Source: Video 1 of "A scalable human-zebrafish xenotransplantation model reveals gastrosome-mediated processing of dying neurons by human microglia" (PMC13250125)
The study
The authors differentiate human induced pluripotent stem cells into microglia-like cells, inject them into the optic tectum (a brain region) of 2-day-old zebrafish embryos, and image the cells live to study how they behave and handle dying neurons.

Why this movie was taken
It is part of the basic description of the transplanted cells. It shows a single human cell carrying cytoplasmic mEGFP (green; line WTC-mEGFP-AAVS1-cl6), with no mutation in the genes studied. The host is not labelled; the matching figure panel is probably an irf8 mutant embryo, which lacks its own microglia, at 3 days post fertilization, 1 day after injection. Light-sheet microscope (Bruker Luxendo TruLive3D), shown as one 3D rendered view in a box with a grid. The pink sphere is a software tracking spot on the cell body, and the line is its track, coloured by time (colour bar at top). Frames are about 5 min apart; the printed clock runs from 0 to about 2 h 40 min. Scale bar 10 µm.

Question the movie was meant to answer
What do the position and shape of a single transplanted cell do over time in the living brain?

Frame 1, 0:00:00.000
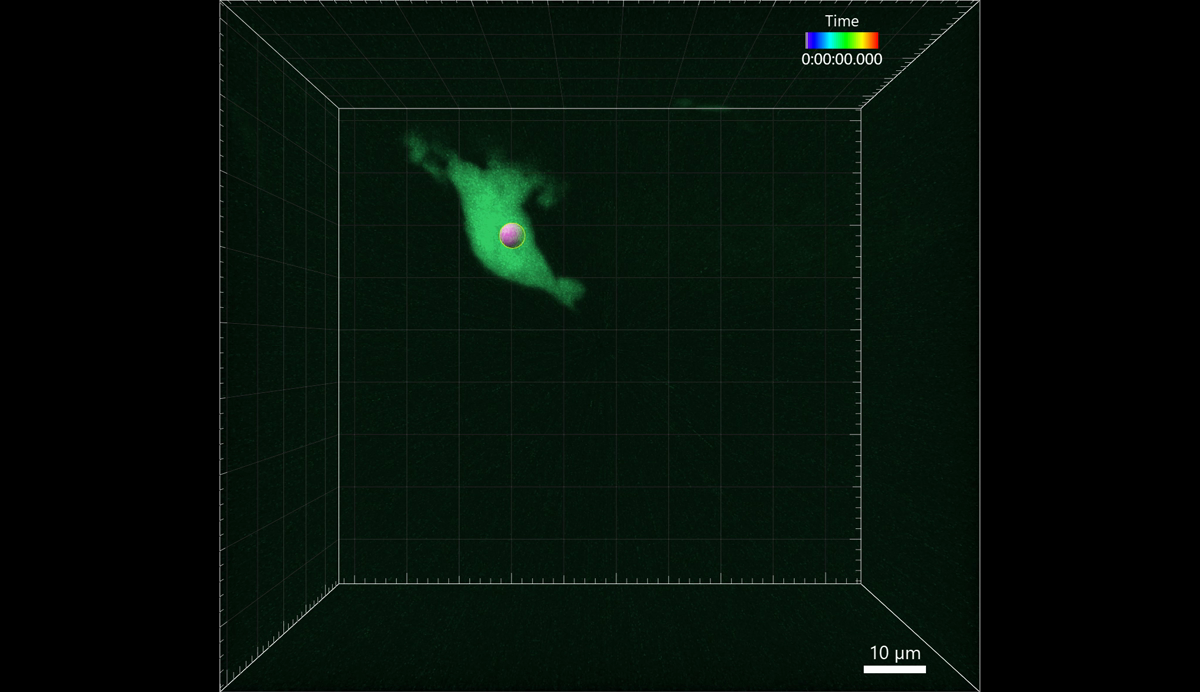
A human iPSC-derived microglia-like cell sits alone in the zebrafish optic tectum, extended and polarised rather than rounded up, so about a day after injection (if this matches the figure panel) it has an intact cytoskeleton and is engaging with the tissue. Its cytoplasmic mEGFP fills a thick body and reaches into processes at both ends, spanning roughly 35–40 µm. One pole carries a thin, irregular process with a small loop and, nearby, a hooked side branch; the opposite pole tapers to a neck with a blunt, swollen tip.

The surrounding neurons and glia are unlabelled, so the dark space is crowded tissue the cell must squeeze through. In other work, microglia survey by extending and withdrawing actin-driven processes, sense cues such as nucleotides from dying cells, and engulf debris; young, amoeboid microglia also move their whole bodies. If the host is an irf8 mutant, few or no resident microglia would compete for these tasks.

The hook and loop could be exploratory protrusions or membrane folding around unlabelled material; one view cannot decide. The body shows no clear mEGFP-excluding vacuole, though the 3D rendering could hide one. Two-ended extension leaves the direction of travel open. The movie will test whether the cell migrates, or remodels its processes around a stationary body.

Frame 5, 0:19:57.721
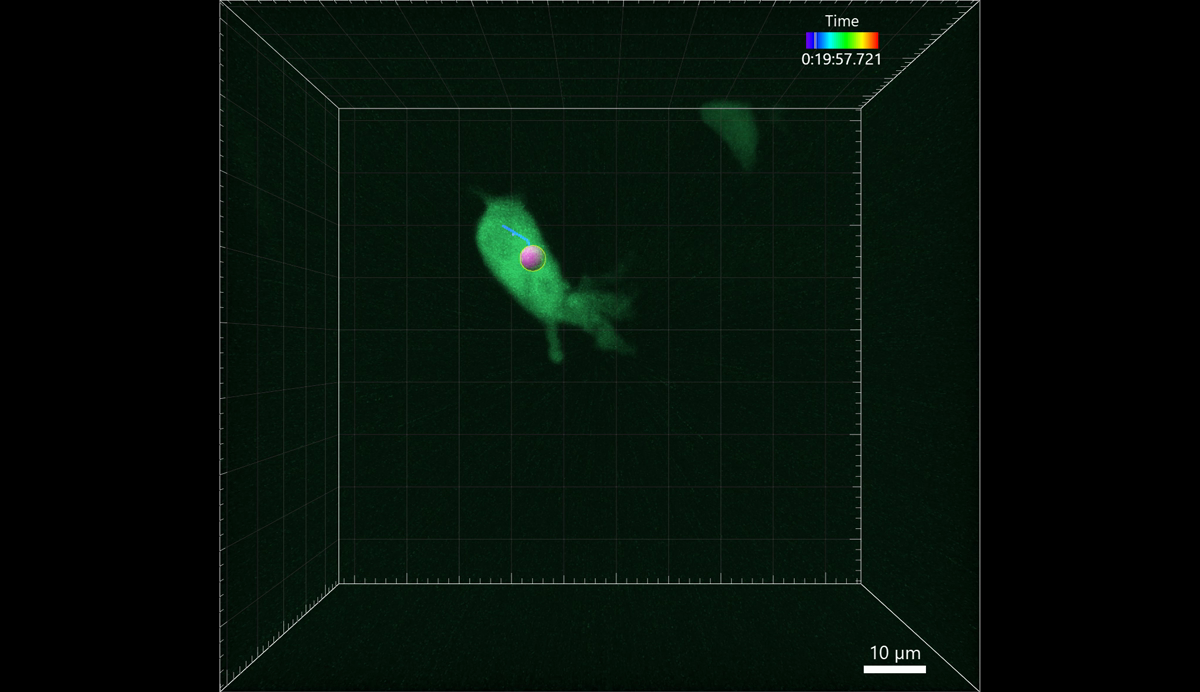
The cell has resolved its two-ended shape into a front and a rear and begun to migrate. Protrusion came first: over about 10 minutes the blunt tip forked into a lobed, looped cluster while the body stayed nearly in place and the side hook disappeared. The opposite process thinned, leaving a piece apparently detached by 10 minutes and gone by 15; it may have been shed, or retracted along a tether too thin to see. Only then did the body advance, by roughly 5–7 µm in 10 minutes, widening the neck behind a fan of new branches as the rear rounded up.

This sequence suggests actin-driven branches probing for a route, followed by actomyosin contraction pushing cytoplasm forward, though neither is labelled. The changing loops fit exploration better than stable engulfment. What draws the cell this way is unknown.

The cell is not quite alone: a dimmer mEGFP-positive structure, probably another transplanted cell, is extending into the volume.

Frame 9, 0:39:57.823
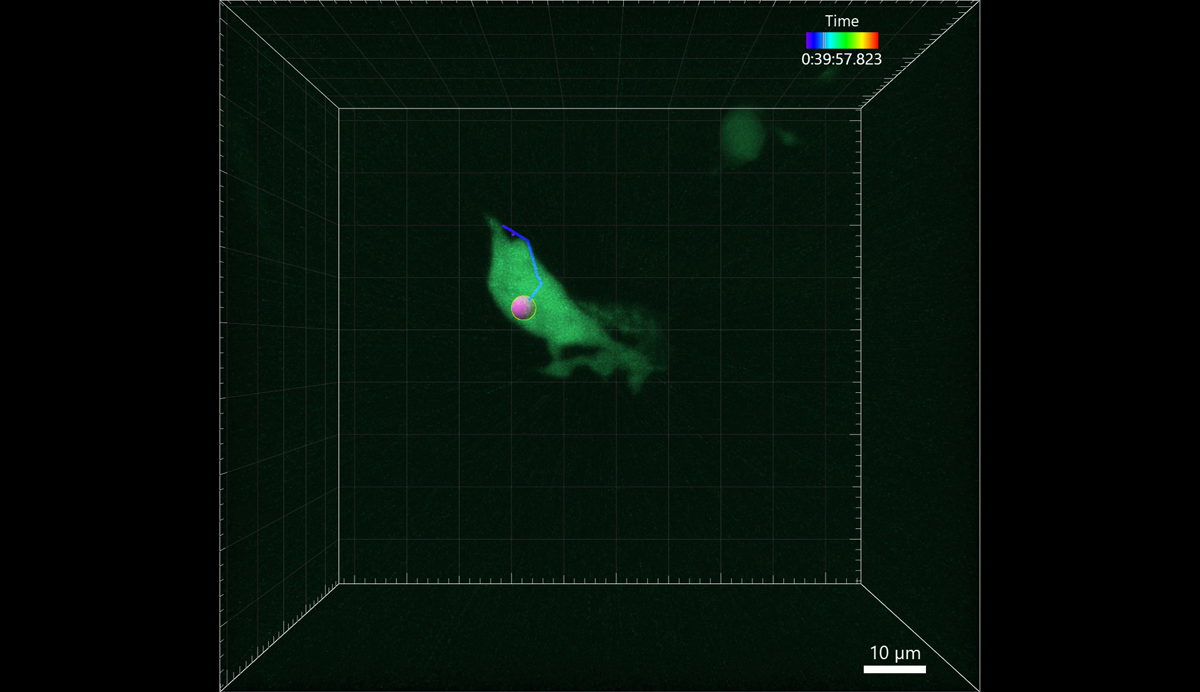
The cell keeps the same front and rear but advances more slowly, apparently selecting a route by trial. By 25 minutes it had branches spread forward and to both sides; five minutes later the side branches had gone and two forward ones remained, joined at their tips around a gap of roughly 5 µm. The longer branch then thickened at its base as cytoplasm moved into it, and the body followed by about 5–7 µm in 20 minutes. The tracking spot's last sideways jump exceeds what the cell outline shows.

The rear is not passive: it pushed out a lobed protrusion by 35 minutes, then withdrew most of it, so polarity is biased rather than locked. Rac-driven actin at the front and contraction behind could explain this, but neither is labelled.

The gap narrows as lacy, probably sheet-like protrusions change around it. They may be feeling around a neighbouring cell; no vacuole shows uptake. The dimmer neighbour has rounded up, so the two cells are not moving in step.

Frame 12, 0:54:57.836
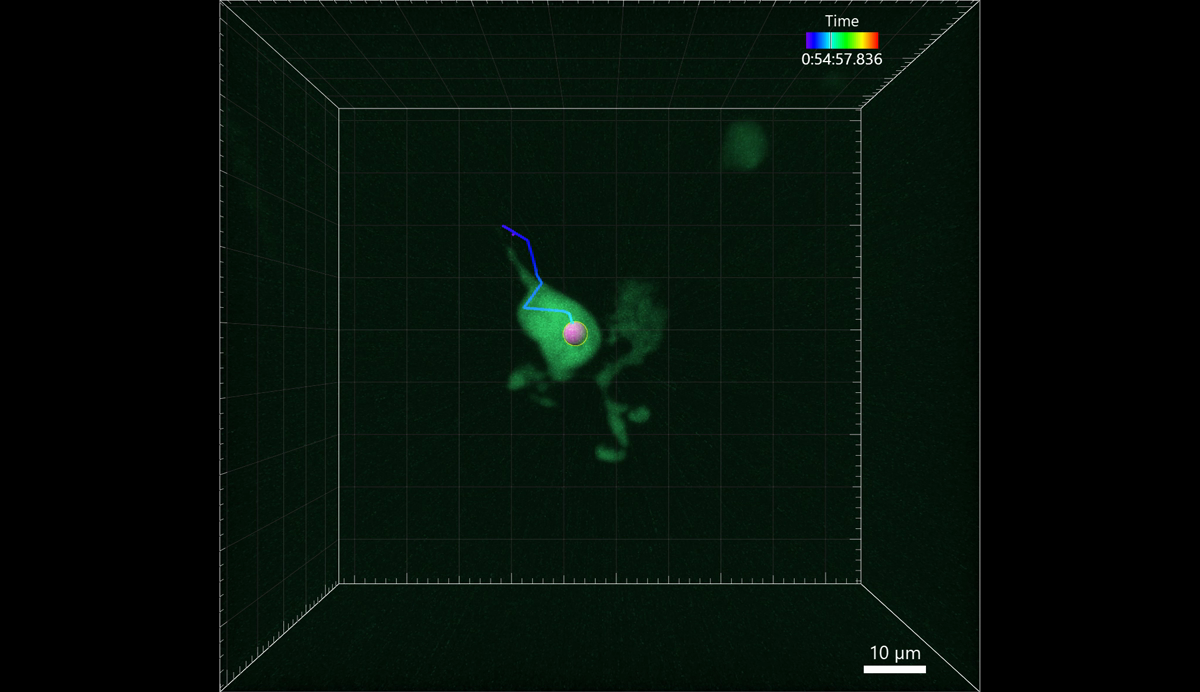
The cell is now putting more of itself into searching than into travelling. Its body moved only about 6–7 µm along the same heading, while its front was rebuilt in every frame. By 45 minutes a broad lacy sheet had filled the earlier gap, and no vacuole was left behind, which favours probing over uptake there. By 50 minutes that sheet had broken up into a ring-like loop, a side knob and a branched process reaching more than 10 µm ahead. By 55 minutes the body had shortened into a compact teardrop, and a thin fan about 10 µm across had spread beside the front.

The fan and several beads look separate from the body. Thin necks holding too little mEGFP to see are probably the reason, although shedding, or for the fan another cell, remains possible.

The rear tail swelled into a club at 50 minutes and thinned again, so cytoplasm probably flowed backward briefly. Rapid actin turnover, unlabelled here, would suit such short-lived protrusions. The dim neighbour stays rounded.

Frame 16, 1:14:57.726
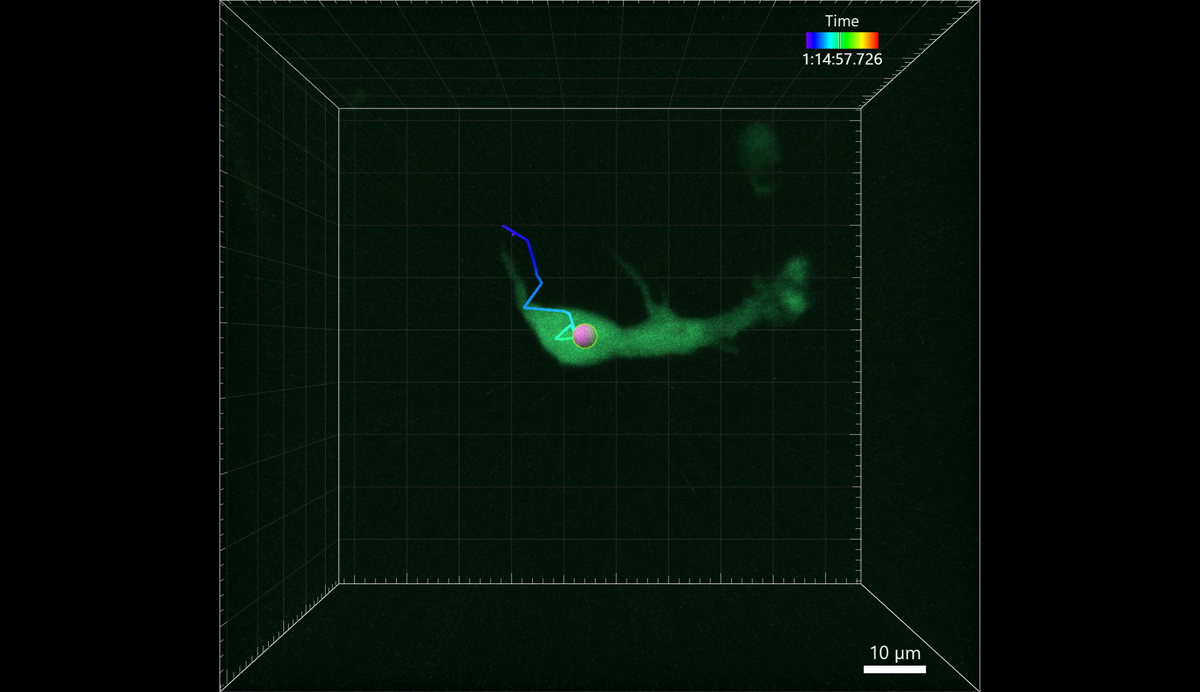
The cell has turned, committing its cytoplasm to a new front about 60–70° from its old heading. At 1 h, the fan had shrunk to one arm of a fork plainly joined to the body, so it belonged to this cell. A lacy sheet then spread to the side while the older forward branches broke into beads, shortened and, by 1:15, disappeared. By 1:10 a slender process tipped by a fine filament ran out on this side, with a faint sheet about 10 µm across still spread along its flank. Five minutes later the sheet had gone, a thin side branch remained, and a thick, lobed-tipped arm over 30 µm long lay along much the same course as the process.

The body barely moved until the arm filled; the track's zigzag lies within it. In dendritic cells at a branching channel, several protrusions enter and all but one withdraw, coordinated by microtubules and local RhoA-driven contraction (PMC7265309). A similar selection, or competition for actin regulators or membrane, could work here, but none of this is labelled. The rear swelled, then thinned as the new arm filled, consistent with cytoplasm shifting forward. A local cue or an easier gap could have set the turn. The dim neighbour has begun to put out a small knob.

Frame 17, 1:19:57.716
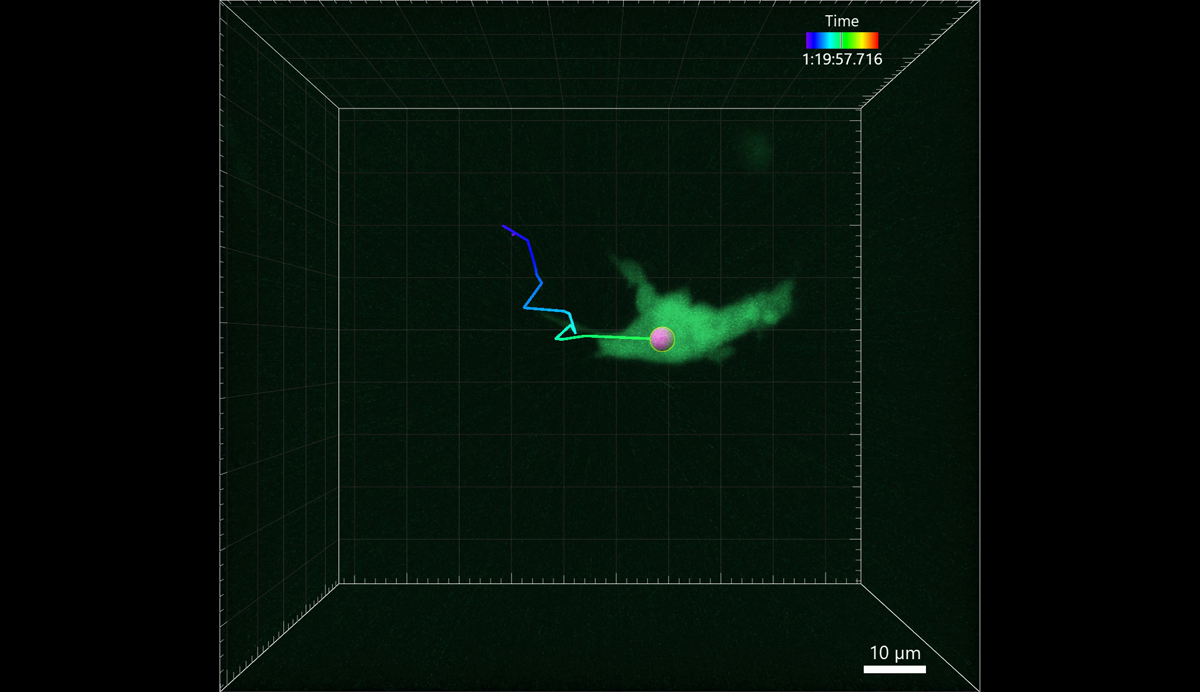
The cell has pulled its body into the arm it built five minutes earlier, completing the turn in its fastest step so far: the bulk of the cytoplasm, and probably the nucleus, moved about 11-13 µm in 5 minutes. The front gained no ground. Its lobed tip drew back by about 3 µm while the rear edge advanced about 11 µm, so the cell shortened from roughly 45 to 32 µm. The side branch and the small spur opposite kept nearly the same places in the tissue as the body reached them, which suggests that the protrusions were anchored and that the body moved toward them.

Actomyosin contraction at the rear, or pulling from the front, could drive this; neither is labelled. A faint thread behind the blunt rear looks like the old tail, stretched or still retracting. The side branch has thickened with cytoplasm, so a competing route remains open. The neighbour's knob is gone and its signal is fainter, perhaps because it is leaving the imaged volume.

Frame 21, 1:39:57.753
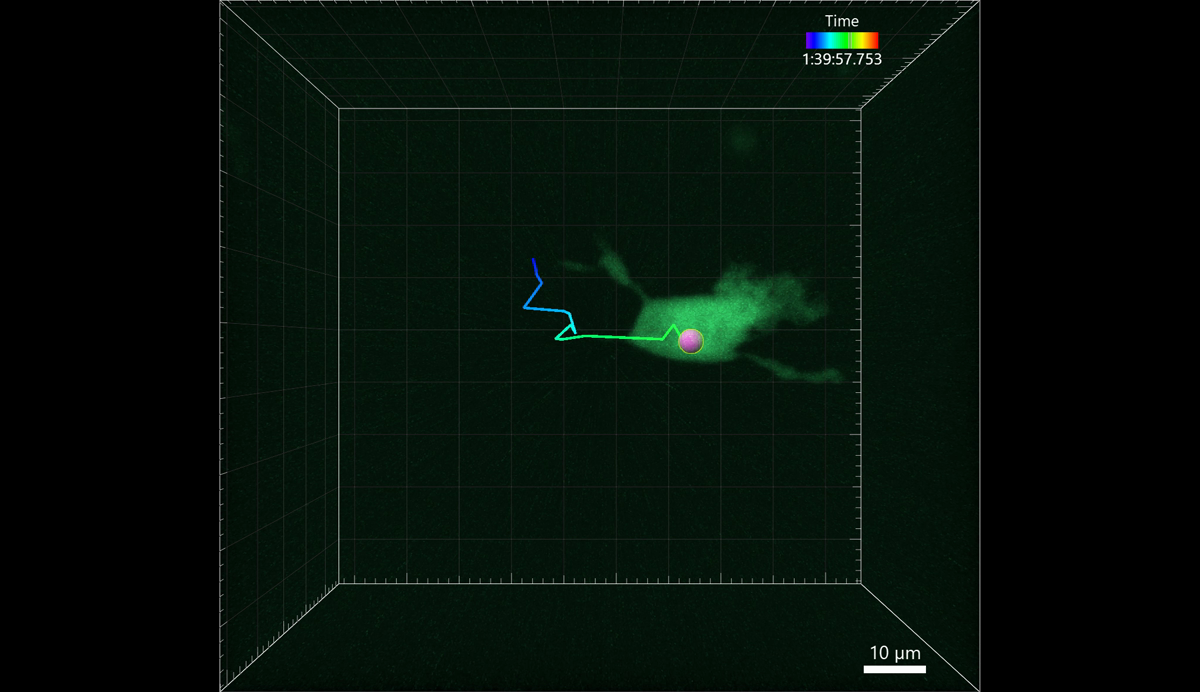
The cell has slowed after its lunge and gone back to probing, while holding the new heading. Its body moved only about 3–5 µm in 20 minutes, and the rear drew into a compact, blunt mass as the last beads of old tail vanished.

The front split its effort. The thick arm thinned as a second process grew from about where the small spur had been. The second process was lobed at 1:30, then became a smooth strand roughly 16 µm long. Meanwhile loops and lacy folds beside the first arm gave way to a broad fan, now filling with cytoplasm from its base. So far the fan holds more of the front's cytoplasm than its rival; no clear vacuole indicates uptake.

The side branch probed backward before it failed. Between 1:20 and 1:30 its tip grew about 11 µm toward the old rear, more than half of that in the first five minutes, so it was not merely stretched as the body left. A bend near its former tip stayed almost fixed in the tissue until about 1:35, which suggests an anchor there. The rearward part then mostly withdrew, leaving a thin neck with a swelling that trails the cell. Local actin assembly probably builds the protrusions while contraction keeps the rear compact, but neither is labelled.

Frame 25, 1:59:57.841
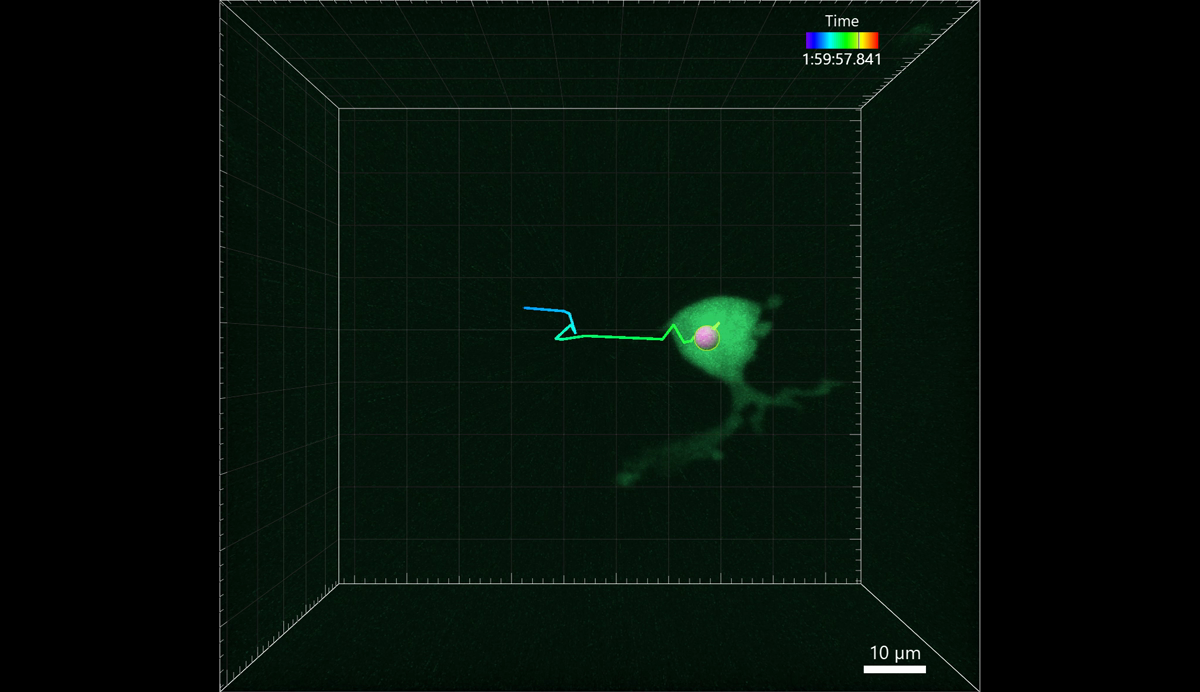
The cell has abandoned the fan and is searching away from its old heading, first to the side and then partly backward; the cytoplasm already in the fan did not commit it to that route. By 1:45 the fan was breaking into loops and strands while a new branch emerged from the flank. The branch then forked, and between 1:50 and 2:00 one arm grew to roughly 25 µm from the body, while the fan shrank to short knobs.

The thin second process had a bulb at its tip at 1:45, met or overlapped the new branch at 1:50, and was lost by 2:00. The trailing branch withdrew too, and a faint lobed rear protrusion came and went.

The cell mainly gathered itself in: its rear edge advanced about 6 µm but the body's centre only about 3 µm, as it rounded into a compact mass. Cytoplasm returning from the withdrawn processes and rising cortical tension probably contributed. The new arm may have won limited actin regulators and membrane, or kept its microtubules while rivals lost theirs, though these are unlabelled. It still holds little cytoplasm, so the cell has not committed to this route. No vacuole is evident, and the dim neighbour is no longer visible.

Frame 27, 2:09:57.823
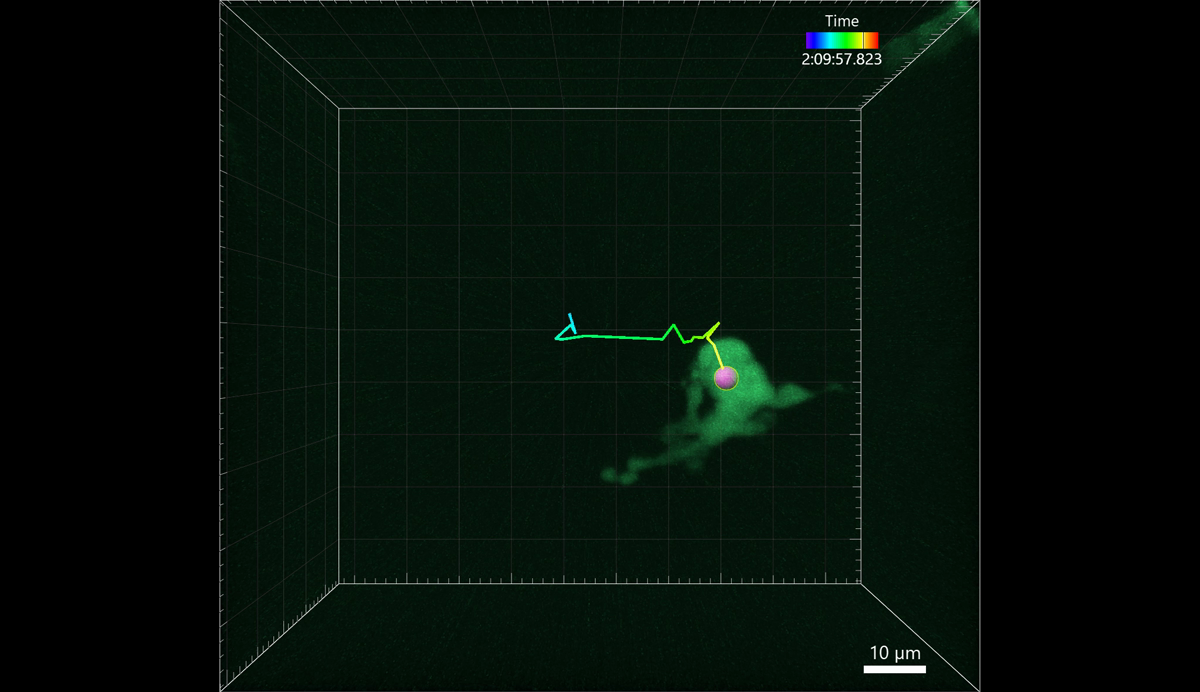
The cell has now committed to the route it was only probing at 2:00, moving its body out of the rounded pause and into the branched neck. The neck and arm base thickened by 2:05 as the rear drew in, then the bulk of the cytoplasm filled the fork. The body moved about 7 µm in 10 minutes, slower than the earlier lunge. The long arm's tip gained ground by 2:05, then partly drew back while staying beaded, so the body is again catching up with a process already laid out. Rear contraction or traction from the front could do this; neither is labelled.

The choice is not final: the opposite branch has also thickened at its base, while the last knobs of the old fan have gone. By 2:10 a flank strand runs beside the body toward the arm, bordering a small mEGFP-free gap. It could be probing around a neighbouring cell or an early cup, but uptake is not shown.

Another mEGFP-positive process, probably from a second transplanted cell, is extending into the volume's edge.

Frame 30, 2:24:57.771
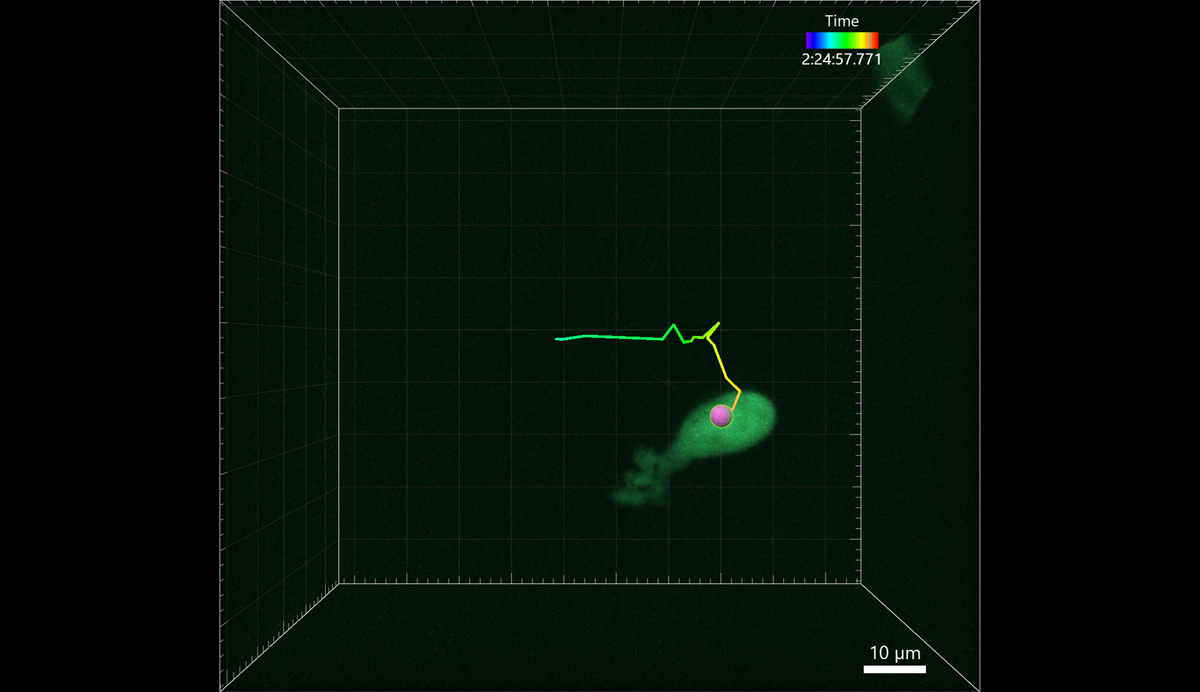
The cell has ended the contest between its branches and realigned its whole body behind the winning arm. The opposing branch shrank to a short spike by 2:15 and was gone by 2:20, and that flank became part of a smooth, rounded rear. The body moved about 7 µm, nearly all of it in the first 10 minutes, as its bulky mass became a teardrop tapering into the arm.

The front gained little ground. Its beaded strand opened into faint loops and lobes by 2:15, then drew into a denser cluster as the neck thickened by 2:25. This again fits a cell that lays out a process, then brings its body along. Loss of the rival branch probably lets contraction act along one axis, while actin turnover keeps reshaping the front; neither is labelled.

The small flank gap closed without leaving a visible vacuole, which favours probing or membrane folding over uptake. The second mEGFP-positive cell has broadened at the volume's edge, still far away.

